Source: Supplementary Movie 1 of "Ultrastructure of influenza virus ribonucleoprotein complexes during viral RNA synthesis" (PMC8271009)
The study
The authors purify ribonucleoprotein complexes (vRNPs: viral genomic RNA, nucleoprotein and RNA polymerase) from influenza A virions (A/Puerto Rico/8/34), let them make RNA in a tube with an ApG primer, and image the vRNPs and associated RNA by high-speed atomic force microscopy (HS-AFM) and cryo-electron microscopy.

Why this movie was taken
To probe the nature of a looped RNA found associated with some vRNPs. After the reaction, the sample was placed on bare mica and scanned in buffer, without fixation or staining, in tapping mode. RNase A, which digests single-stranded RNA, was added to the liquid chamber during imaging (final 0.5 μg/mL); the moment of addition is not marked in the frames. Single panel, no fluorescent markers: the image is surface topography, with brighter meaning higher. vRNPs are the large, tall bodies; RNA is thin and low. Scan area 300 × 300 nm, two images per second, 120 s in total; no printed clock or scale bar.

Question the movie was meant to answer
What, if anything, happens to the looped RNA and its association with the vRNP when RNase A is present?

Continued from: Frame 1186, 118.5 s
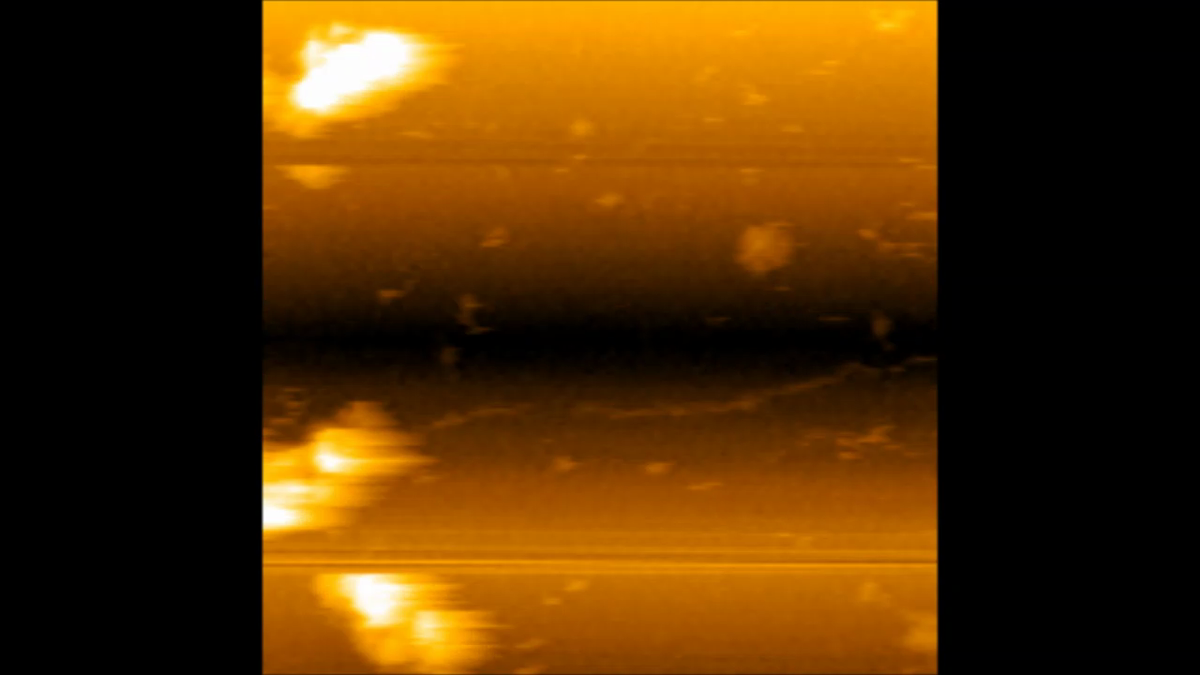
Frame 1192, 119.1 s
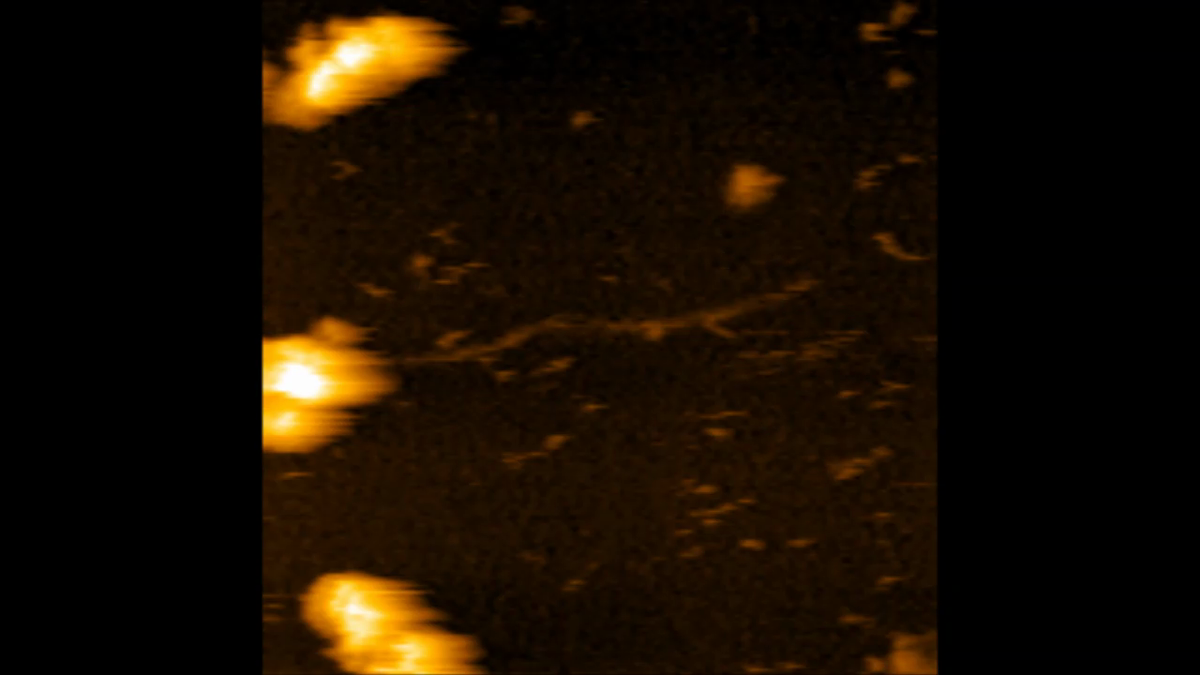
The looped RNA's remnant is still long and joined to the central vRNP near the movie's end, so visible digestion by RNase A has not occurred. With the background level again at 119.0-119.1 s, it runs almost unbroken for about 190 nm from the rod's flank. Its tip falls short of the scan edge. After allowing for drift, the continuous stretch has barely shortened; only the patchy distal pieces seen at 118.5 s are missing, which could be lifting or a terminal cut.

A short side arm now leaves the strand about 50 nm from its tip, with scraps continuing in line. Together they span roughly the length of the second RNA, which probably still meets the main strand here, poorly adhered or partly cut. The extra flecks elsewhere may be fragments or protein, many hidden earlier by the slope.

The vRNPs remain bulky and the central one keeps its knob. The RNA's persistence still favours duplex, but without a known RNase A arrival time it cannot prove it.

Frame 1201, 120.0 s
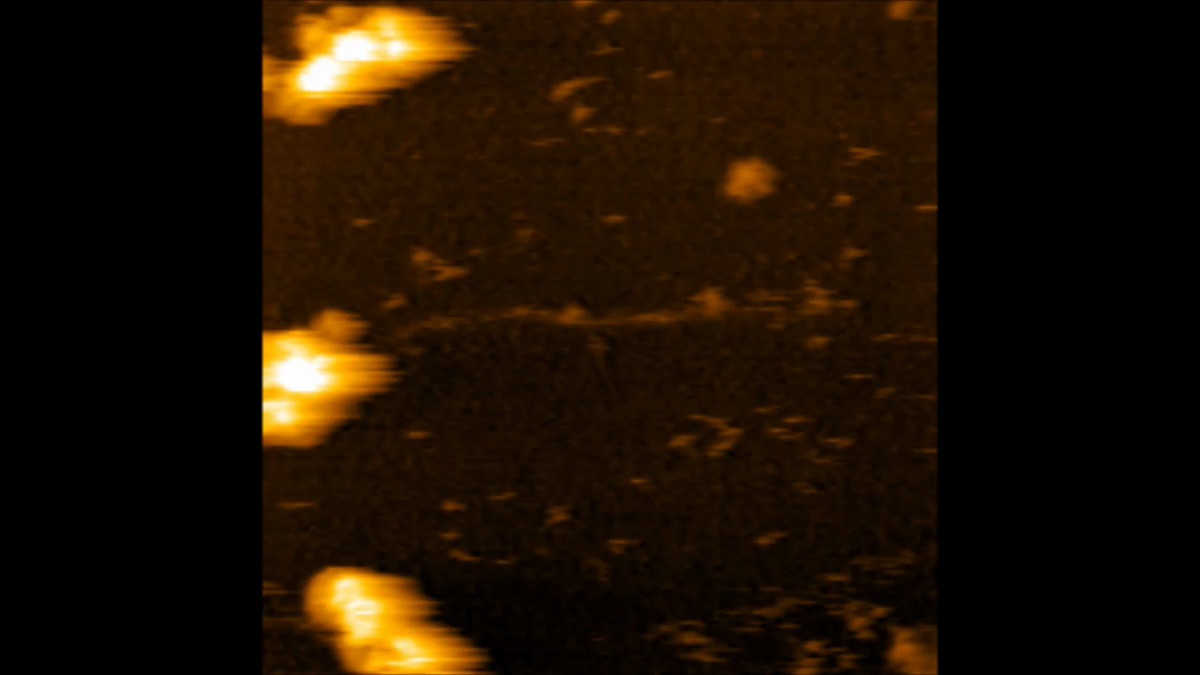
The looped RNA's remnant ends the movie as a long strand beside the central vRNP, with no sign of progressive RNase A digestion. Its rod-proximal half smears at 119.6 s while the distal part stays, then by 120.0 s it is traced as a flatter, almost straight path of about 145 nm, with patches carrying it past 200 nm. Those patches favour lifting over the terminal cut I considered at 119.1 s. The inner end shifts toward the rod's knob and stops roughly 15 nm short, so attachment is likely but not visible in this last scan. Thickenings along the strand could be folds or bound protein.

The side arm is lost. A thin arc meets the low body at the scan corner at 119.6 s, then becomes scraps; one frame cannot separate cutting from lifting.

Over 120 s the loop opened, yet its long RNA and the vRNPs persisted. If RNase A was active, this favours duplex or otherwise protected RNA, though isolated single-stranded cuts, perhaps even the loop's opening, remain possible.

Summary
Influenza vRNPs pack genomic RNA along nucleoprotein, with a polymerase that copies it. Here ApG-primed synthesis came before imaging, so the movie follows vRNPs and RNA remaining afterwards, not elongation. At 0–18 s a thin RNA loop leaves and rejoins the central vRNP. At 18.0 s the lower vRNP loses a knob, apparently dragged off by the scanning tip and still tied to a thin strand. Between 19.5 and 21.0 s the central loop opens into an extended strand, traced to the rod's upper flank at 21.0 s, so one end stayed held.

The long RNA then fades and returns repeatedly (42–44.7 s, 92.7–94.2 s, 109.5–111 s), as expected if it lifts off the mica. It is about 200 nm long at 68.1 s, close to the loop's contour of 170–190 nm. Two independently moving strands show at 84–111.6 s. Scan disturbances from 113.7 s do not remove the RNA, and about 145 nm of nearly continuous strand, with patches beyond 200 nm, remains at 120 s. The vRNPs bend and pivot but keep their bulk.

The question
The movie answers this partly. The loop opens (19.5–21.0 s), but its long RNA is not progressively digested and stays with the vRNP: it is traced to the rod at 44.7, 76.5 and 117.5 s. RNase A prefers single strands, and duplex geometry hinders its cleavage reaction (PMC3050822), so resistance to active enzyme favours duplex, probably product paired with template freed from nucleoprotein. In the companion RNase III movie a similar loop opens at about 46 s and is left as two short stubs by about 66 s, so digestion would be visible by this method. Later work from the same group describes these loops as double-stranded and digests loops from infected cells with RNase III (PMC12548412). Protein protection remains possible here. The loop's opening could be a cut, a released end or scanning damage; the knob was torn off just before it. Enzyme arrival is unmarked: the late jolts bring no rise in low granules, and the RNase III movie shows no such jolts, so they are weak evidence of addition. A timed addition with a single-stranded control would settle this.

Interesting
1. The opened RNA repeatedly swings from the central rod's upper end or flank (84–117.5 s), so one anchor may outlast the other. Polymerase or remaining nucleoprotein could hold it. I am moderately confident of the attachment, but not of the holder. At 84.0 s the two strands total about 385 nm, twice the original loop, so some RNA came from beyond the scan, another molecule or the vRNP. Polymerase-labelled vRNPs imaged in a wider scan would test both.

2. The lower vRNP's knob comes off and returns at 13.2–14 s, is pulled away on an RNA strand at 18.0 s and separates from that strand at 35–36 s. It then lingers beside the central rod for 20 s or more. It could be polymerase or a nucleoprotein cluster leaving with RNA. I have low confidence in its identity. Antibody or gold labelling, and varying the scan force, would help.

3. vRNP ends rearrange while the rods persist: the upper vRNP shows a low lobe with a central dip from about 40 s, and the lobed rod extends a knob by 82.2 s that becomes two lobes by 107–109.5 s. The ends may be looser than the helical middle, perhaps easing template release. I am fairly sure of the mobility, but not that it relates to synthesis. Comparing vRNPs with and without nucleotides would test this.

